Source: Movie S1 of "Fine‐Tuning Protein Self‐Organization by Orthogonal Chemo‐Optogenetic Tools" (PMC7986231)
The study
The authors reconstitute the bacterial division protein FtsZ, a GTPase and tubulin homologue, from purified protein without cells. They replace single tyrosines with a photocaged tyrosine (ONBY) that UV light can uncage, and compare caged, uncaged, mutant and wild-type protein on model membranes.

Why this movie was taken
It is the wild-type reference. FtsZ-YFP-mts (0.5 µM) is on a supported lipid bilayer with 4 mM GTP and 1 mM Mg2+. YFP (shown yellow) reports FtsZ at the membrane; the mts is an amphipathic helix that attaches the protein to the bilayer. Imaging is by TIRF microscopy, single panel, 300 frames about 3 s apart, with a printed clock from 0.00 to 14.95 min. Scale bar 5 µm.

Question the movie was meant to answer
How do the arrangement, amount and motion of FtsZ on the membrane behave over time when GTP is present?

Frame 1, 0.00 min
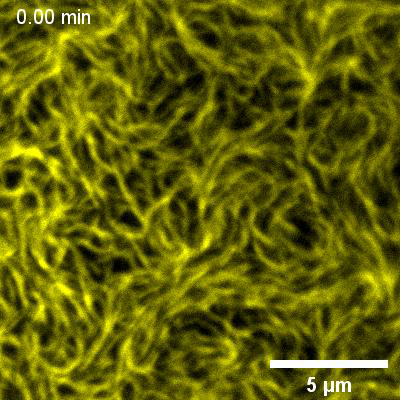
FtsZ, the tubulin-like GTPase that organises the bacterial division ring, is working here without a cell. GTP-bound subunits join head to tail into polar protofilaments, and the interface between neighbours completes the site that hydrolyses GTP. Hydrolysis weakens those contacts, so filaments can gain subunits at one end and lose them at the other, a turnover called treadmilling. The membrane-targeting helix replaces natural anchors such as FtsA and ZipA, holding the polymers against the bilayer, where TIRF detects their YFP. In wild-type reconstitutions, curved filaments treadmill into rings at intermediate surface density, whereas crowded membranes carry jammed bundles (PMC5979038). This sample is almost certainly the photocaged Y222ONBY protein: the study's wild-type movie begins with sparse, separate curved strands. Caged at tyrosine 222, FtsZ keeps under 5% of normal GTPase activity and forms a disordered mesh instead of rings (PMC11869211).

At clock zero FtsZ has already polymerised and attached: long, interwoven strands cover the membrane, with arcs and a few closed loops about 1–2 µm across between small protein-poor gaps. The visible strands are probably bundles or overlapping filaments, since a single protofilament is only nanometres wide. FtsZ is densest toward the left, where strands merge into bright patches. Crowding and slow hydrolysis may both keep arcs from separating into rings. A single frame cannot show whether these polymers are treadmilling.

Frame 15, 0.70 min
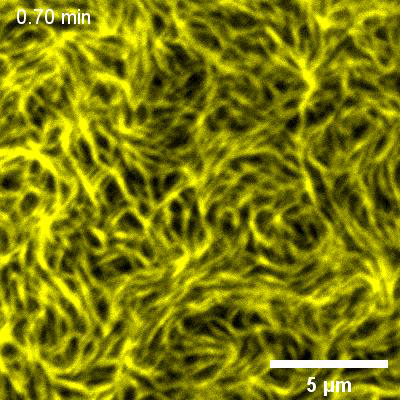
FtsZ is probably still accumulating on the bilayer, although only part of the rise in YFP can be read that way. The signal grows by about 30% in 42 s, on the right at least as much as on the left. Roughly half of this comes gradually in the first 27 s, while the strands stay sharp. The rest comes within about 12 s as the whole field blurs and refocuses, so a focus change may account for it. Soluble GTP-bound FtsZ probably joins anchored polymers and existing bundles. A saturated signal in the thickest bundles hides how much they gain.

The polymers also rearrange while the main bundles and junctions stay nearly in place. Thin strands between the left-hand bundles bend, appear and disappear over tens of seconds, and protein-poor gaps narrow or split. Subunit turnover within a lasting scaffold would explain this, as would short filaments sliding or detaching; no consistent direction is clear enough to demonstrate treadmilling. The arcs remain interlinked rather than separating into rings, in keeping with crowding and with weak GTP hydrolysis in caged protein.

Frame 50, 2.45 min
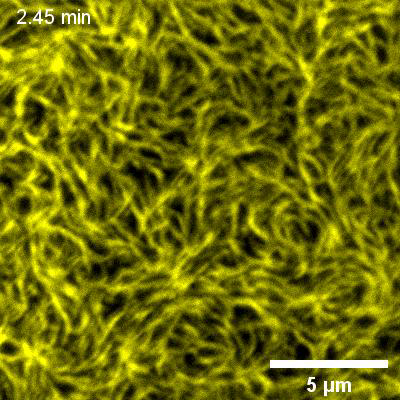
FtsZ has stopped accumulating and is now loosening its thickest bundles, leaving a somewhat more even mesh in which long strands still remain. The left-hand bundles stay bright until about 1.6 min, then dim and split. By 2.45 min the dense node there has largely dispersed, and an arc about 1.5 µm across curves beside its former position. Neighbouring strands also begin to lose their shared alignment from about 1 min. The scaffold that seemed fixed over seconds is therefore remodelled over a minute or two, although the upper-right junction survives in weaker form.

YFP signal falls about 13% from its peak near 1 min, so net loss of FtsZ may free jammed filaments. Subunit exchange supported by the caged protein's small remaining GTPase activity, or lateral sliding, could also separate overlapping filaments. Bleaching may contribute to the dimming, but would not rearrange strands.

On the right, arcs already curved around a protein-poor centre at clock zero. They persist and become more finely nested by 2.45 min, as intrinsically curved filaments would favour. This resembles a swirl, but no net rotation is detectable among ring-like sites before 2.5 min.

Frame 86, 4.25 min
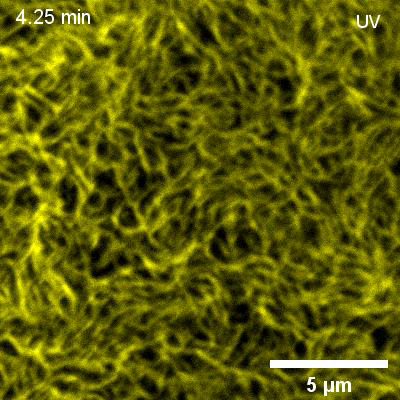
UV exposure starts at 2.50 min, which should begin removing the cage from tyrosine 222. For this protein, 5 min of irradiation raised GTPase activity more than 22-fold in solution (PMC11869211). Faster hydrolysis would let subunits leave bundles sooner, but the membrane shows no sudden response. FtsZ keeps losing shared strand alignment, and YFP keeps falling about 11% per minute, both at nearly the rates seen in the minute before UV.

FtsZ is shifting from long, shared bundles toward shorter, more strongly curved strands. The radiating bundles below the centre last until about 3.6 min, then partly disperse and regroup as one bent strand. Nearby, strands edging a protein-poor gap bend into a closed loop about 1 µm across by 3.95 min, which remains at 4.25 min. The right-hand nested arcs, by contrast, fade, and the left-hand bundles only thin.

Uncaging probably sustains this loosening, but bundles had begun to separate before light. Falling surface density could by itself favour shorter, more mobile filaments. In the study's unexposed caged movie, FtsZ instead accumulates for 15 min and its strands become more persistent, although that membrane starts nearly bare. The dimmer YFP may reflect FtsZ loss, bleaching or focus, and treadmilling remains unproven.

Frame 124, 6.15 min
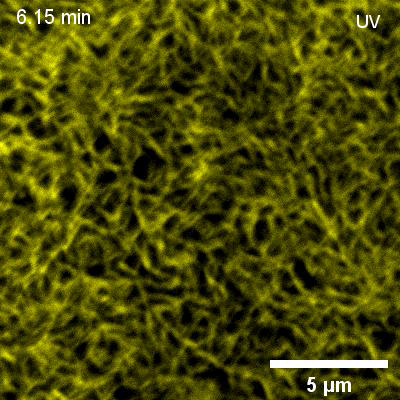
FtsZ keeps redistributing into a finer, more even mesh under UV, and its closed rings do not stay closed. The loop that formed at 3.95 min is still closed at 4.55 min but has lost its outline by 4.90 min. Curved strands flank the same gap again at 5.25 and about 5.85 min, so the site outlasts the ring. The left-hand bundle splits by 4.55 min, thins unevenly and is no longer a dominant trunk by 6.15 min, when a slender diagonal strand crosses its former area. Assembly continues alongside this loss: strands fill a gap near the upper-left edge by about 5.7 min, and a straighter strand stands out at right of centre by the end. Meanwhile another gap about 1 µm across opens left of centre.

Subunits and short filaments are probably leaving some bundles and joining others, consistent with GTP-driven turnover in increasingly uncaged protein, though sliding could contribute. The pattern also loses its memory slightly faster than before UV. YFP falls by a further 20%. Bleaching may account for part of that, but not for the rearranged strands and gaps. Continuous remodelling is clear; directional treadmilling is not, and the gradual change does not single out UV as its cause.

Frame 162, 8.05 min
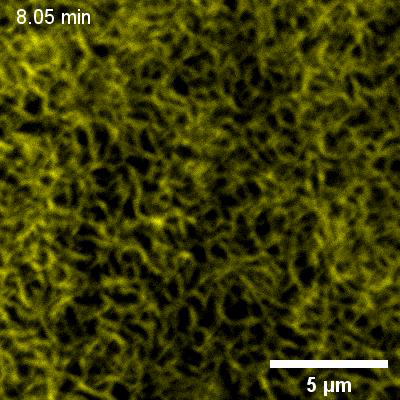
FtsZ is losing its last long, shared strands in the lower left and becoming a sparser mesh of short, curved segments. The diagonal strand there breaks into pieces by 6.45 min and cannot be followed by 6.80 min. Protein-poor spaces then widen and join from about 7.40 min. Assembly continues meanwhile: strands bend around a gap about 1 µm across by 7.10 min, but that ring does not last to 8.05 min. A dense patch also gathers left of centre from about 6.80 min. Filaments probably fragment or shed subunits that rejoin elsewhere, so curved shapes form without becoming stable rings.

One gap at lower right persists throughout, although its outline changes, so turnover does not refill every space quickly. The gap near the upper-left edge, filled earlier, is open again by 8.05 min. Such sites may be local membrane defects or spaces that surrounding filaments avoid.

UV stops at 7.50 min, after 5 min of exposure, and the mesh shows no return to bundles by 8.05 min. Uncaging is irreversible, so this fits, but about half a minute is too short a test. YFP dims another 21% over the interval, with loss of FtsZ and bleaching both possible.

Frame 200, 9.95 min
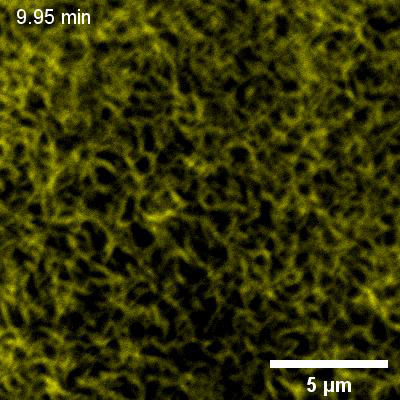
FtsZ approaches a dynamic steady state in its arrangement: the mesh keeps its overall texture while strands come and go. Turnover is uneven. Many strands change within tens of seconds, yet about half of the local pattern is still recognisable after a minute. In the study's wild-type movie only about a quarter is. Straighter strands 2–3 µm long stand out on the left at 9.30 min, but by 9.95 min they have broken up or merged into shorter curves. GTP-driven subunit exchange probably maintains this balance, with filament sliding or detachment as alternatives.

Some sites outlast their strands. A gap just under 1 µm wide on the left persists as FtsZ almost encircles it by 8.70 min, then forms changing arcs along its upper edge. This suggests curved filaments repeatedly assembling around one centre, though rotation there is not shown. A dense patch nearby also lasts throughout, changing from a spot to an arc, possibly because overlapping filaments capture new ones. The gap near the upper-left edge partly fills by about 9.0 min and reopens by 9.65 min.

FtsZ has not rebuilt thick bundles almost 2.5 min after UV stopped, which fits irreversible uncaging, but a sparser membrane might also resist rebundling. YFP still falls about 14%, more slowly by the end.

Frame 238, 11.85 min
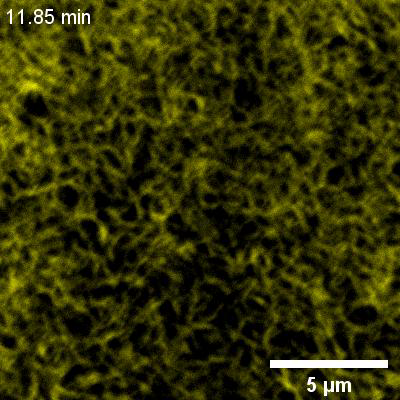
FtsZ remains near dynamic steady state: the mesh changes little overall and YFP falls only about 4%. Strands are replaced unevenly. Some change within 20–40 s, but more than half of the local pattern survives that long, and about a third is still present after 5 min. A mobile population therefore seems to work within a slower framework. Continued remodelling suggests that GTP has not run out, since its exhaustion should eventually disassemble the polymers.

The pattern keeps a memory of certain places. Left of centre, the dense arc at 9.95 min becomes a ring about 1–1.5 µm across by 10.60 min, opens into an arc, closes again around 11.20–11.55 min, then shrinks to a partial curve. Curved filaments are probably being rebuilt around a shared centre by subunit exchange and capture by existing polymers; sliding could contribute, and rotation is not demonstrated.

A gap near the upper-left edge stays open throughout and is about 1 µm wide by 11.85 min, with denser FtsZ along its upper rim. The polymers may exclude filaments that do not fit their curvature, or the membrane there may bind poorly. No thick bundles return.

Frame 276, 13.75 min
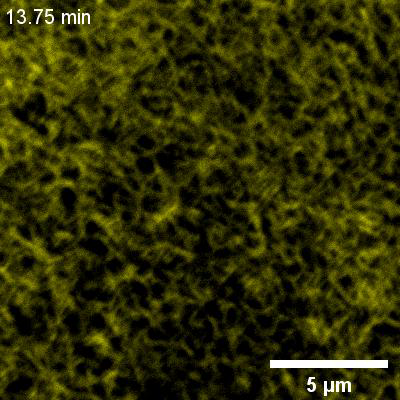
FtsZ stays near dynamic steady state, still rebuilding its mesh without returning to thick bundles or visibly losing much bound protein. Continued replacement of strands suggests GTP remains sufficient almost 14 min in.

Curved polymers can hold a shape longer than many of their neighbours. Left of centre, an arc closes into a ring about 1 µm across by 12.15–12.50 min and stays closed, though shrinking, until about 12.95 min. By 13.10 min it has opened into a cup. Strands again border a small gap at that place at 13.45 min, but they do not close a ring by 13.75 min. Subunits are probably exchanging within a small group of curved filaments, though filament capture or sliding could also maintain it. Rotation of this ring is not shown. Another ring, near the left edge at 12.35–12.65 min, is losing its outline by 12.80 min, so ring lifetimes vary. A nearby dense patch changes from a spot to a short band, probably where overlapping filaments keep recruiting others.

The upper-left gap persists but becomes irregular as its dense rim thins. The oval gap at lower right loses its outline as strands enter the area, making a fixed membrane defect less likely there.

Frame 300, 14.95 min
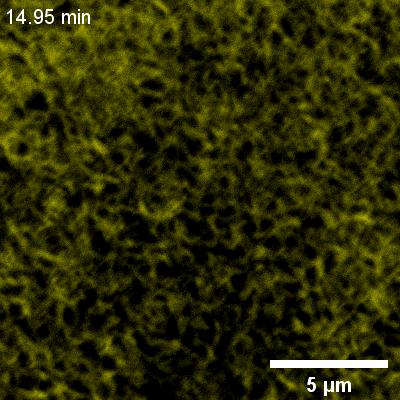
FtsZ ends the recording still remodelling a thin, curved mesh, with no return to thick bundles and only about 8% further dimming of YFP. GTP therefore probably still supports turnover at 15 min.

Left of centre, the dense short band holds until about 14.15 min, fades, and by 14.75–14.95 min gives way to a cup-shaped arc about 1.5 µm wide. Curved filaments are probably being added or realigned where overlapping polymers remain. Near the left edge, strands curl around a small gap by 14.35 min and form a ring just over 1 µm across that lasts to the end, while a larger neighbouring loop, clear at 14.55–14.75 min, is lost by 14.95 min. A straighter strand right of centre also disperses by 14.35 min. The upper-left gap persists, becoming more compact.

Across the movie, FtsZ moves from dense bundles to a constantly renewed mesh with transient rings. By the last minutes ring-like sites show at most a weak clockwise bias, far below the clear one in the wild-type movie, so treadmilling is not established. The unexposed caged movie keeps its dense network, which supports a role for uncaging; the loosening that began before UV still needs another cause.

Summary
FtsZ, a GTPase, forms polar filaments; hydrolysis weakens subunit contacts and permits turnover. The helix anchors these filaments to the bilayer, where overlap probably makes the visible bundles. The UV exposure, from 2.50 to 7.50 min, identifies the protein almost certainly as photocaged Y222ONBY, not wild type. The cage leaves under 5% of normal GTPase activity, and 5 min of light restores much of it (PMC11869211).

At 0 min FtsZ already covers the membrane as a dense network of long, interlinked strands. YFP rises until about 0.7 min, partly through a focus change. From about 1 min, before UV, YFP falls and strands lose their shared alignment; from about 1.6 min the thickest bundles split. Both trends continue through UV without a visible break. By 8.05 min FtsZ forms a dimmer mesh of short, curved segments. This mesh then keeps its texture to 14.95 min while strands are exchanged and rings about 1 µm across form and open.

GTP-driven subunit exchange, with some sliding or detachment, probably explains this. Uncaging probably sustained a loosening already under way, perhaps helped by falling surface density.

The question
Partly answered, for caged protein being uncaged rather than for wild type. The arrangement is clearest: FtsZ passes from long bundles (0.00 and 2.45 min) to a fine, curved mesh (8.05, 11.85 and 14.95 min). The bound amount appears to fall smoothly, by about 55% between 1 and 8 min, then more slowly, another 27% by 14.95 min; bleaching and focus prevent a firm measure of protein loss. Yet YFP rises for 15 min in the wild-type and unexposed caged movies, so bleaching would have to be stronger here to explain the fall alone.

Motion is continuous but uneven. Late in the movie about half of the local pattern survives a minute and a third survives 5 min. In the wild-type movie about a quarter survives a minute and none 5 min. Ring-like sites show no net rotation before UV and a weak clockwise bias later, about a third of wild type and similar to unexposed caged protein. Filament speed and treadmilling are not established. The unexposed caged movie keeps a dense, increasingly persistent network, which supports a UV effect, but it starts nearly bare and is not a matched control.

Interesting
First, bundles loosen before UV (about 1–2.45 min), and neither the fall in YFP nor the loss of alignment quickens when light starts. Residual GTPase activity, partial uncaging before imaging, or loss of FtsZ from a crowded membrane could explain it. The timing is clear, the cause uncertain. GTPase assays and an unexposed caged sample at the same starting density would test it.

Second, a protein-poor gap near the upper-left edge is open at 0.00 and 2.45 min, fills by about 5.7 min, is open again by 8.05 min, partly fills by 9.0 min, and stays open from about 9.65 min to the end. Refilling argues against a simple permanent hole in the bilayer; a patch of weak binding or a site kept clear by curved filaments remains possible. I am fairly confident of the recurrence. A lipid dye, with FRAP of lipid and FtsZ, would separate these.

Third, early nested arcs spread over roughly 2–3 µm (right, 0.00–2.45 min), whereas later rings are nearer 1 µm, the size reported for treadmilling wild-type rings (PMC5979038). In that work crowding arrested filaments in bundles, and intermediate density allowed rings. Size alone may therefore recover before wild-type motion does. Confidence is low to moderate. Curvature and single-molecule lifetimes could be measured at matched density with caged, uncaged and GTPase-deficient FtsZ.

